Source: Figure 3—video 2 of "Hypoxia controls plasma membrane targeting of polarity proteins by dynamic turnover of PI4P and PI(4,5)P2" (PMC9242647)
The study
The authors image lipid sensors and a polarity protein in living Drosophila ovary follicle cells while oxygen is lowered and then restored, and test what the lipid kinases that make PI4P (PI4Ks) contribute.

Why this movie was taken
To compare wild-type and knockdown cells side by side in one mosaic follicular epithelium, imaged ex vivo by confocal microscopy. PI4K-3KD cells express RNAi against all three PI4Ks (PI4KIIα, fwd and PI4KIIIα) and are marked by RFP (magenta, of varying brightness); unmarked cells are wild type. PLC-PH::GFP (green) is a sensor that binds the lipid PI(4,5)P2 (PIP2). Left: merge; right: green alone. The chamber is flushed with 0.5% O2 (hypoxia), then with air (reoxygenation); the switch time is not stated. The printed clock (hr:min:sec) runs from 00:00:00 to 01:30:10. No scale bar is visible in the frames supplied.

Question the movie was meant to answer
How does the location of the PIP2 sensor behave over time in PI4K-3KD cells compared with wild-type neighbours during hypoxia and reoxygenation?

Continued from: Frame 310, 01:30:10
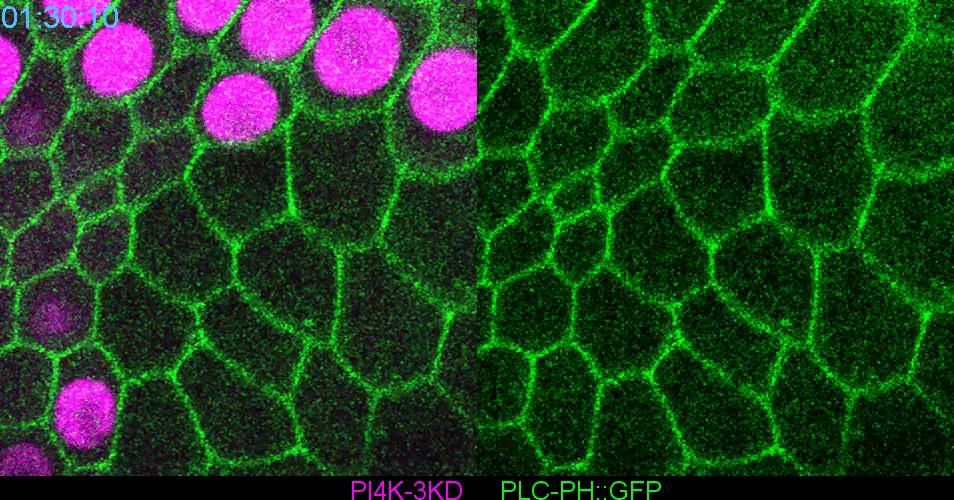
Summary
Follicle cells keep PIP2 in the plasma membrane by constant resynthesis: PI4Ks make PI4P, PIP5K converts it to PIP2, both using ATP, while phosphatases and PLC remove it. At 00:00 PLC-PH outlines both genotypes about equally. Under low oxygen, knockdown cells begin releasing sensor into the cytosol by about 6 minutes, lose half their contact contrast by about 10 and nearly all by 18–28. Wild-type contacts weaken steadily from about 10 minutes, are half lost by about 22, broken by 42 and mostly gone by 55–58. Falling ATP probably lets breakdown outpace resupply, sooner where PI4P-making capacity is low.

The clock lettering changes by 01:09:00, probably marking the switch to air. Wild-type cells relabel their membranes from about 01:10:40 to 01:13:20, each contact in roughly a minute, as their cytosol darkens. Knockdown outlines first appear clearly at about 01:16:10, cover most of the clone by 01:21:30 and all of it by 01:25:40. At 01:30:10 both genotypes again hold the sensor at the membrane.

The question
In both genotypes the PIP2 sensor moves from membrane to cytosol in hypoxia and back after reoxygenation, but knockdown cells reach half loss about 12 minutes earlier and near-complete loss 20–25 minutes earlier. They reach half recovery 6–10 minutes later and full recovery up to about 12 minutes later. The movie answers this clearly for sensor location, because the difference is sharp between touching cells at the clone edge. The frames at 00:17:00, 00:42:00, 01:14:40, 01:21:30 and 01:25:40 show it best. Exact lags are less certain, because position alone shifts timing by many minutes in a companion wild-type movie. It answers only partly for PIP2 itself: PLC-PH also binds IP3 and has a detection floor, focus drifts, and mixed borders cannot be resolved. It shows essentially one clone, measures neither ATP nor PI4P, and cannot say which PI4K matters.

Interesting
First, RFP leaves knockdown nuclei within about 2 minutes and re-enters from about 01:13:00, before membrane PIP2 returns. Nuclear import may report cellular energy, and its early return suggests that PI4P supply, not ATP alone, delays PIP2. The redistribution is clear; the cause is a moderately confident guess. An ATP sensor, with nuclear RFP in wild-type cells too, would test it.

Second, wild-type recovery starts far from the clone and sweeps toward it, edge cells following by up to about two minutes. A companion movie of wholly wild-type epithelium also recovers as a wave, so uneven oxygen arrival is favoured over an effect of knockdown neighbours, with moderate confidence. Clones of varied position, with an oxygen probe, would test this.

Third, PLC-PH spots appear in knockdown cells from about 01:15:30. They lie only slightly nearer to future contacts than chance, and some remain inside cells already outlined. PIP2 may form on internal membranes as well as in membrane patches; neither is settled, and vesicles are at least as likely. A companion PI4KIIIα-knockdown movie shows similar internal spots. Fast three-dimensional imaging with membrane, endosome and PI4P markers would test this.

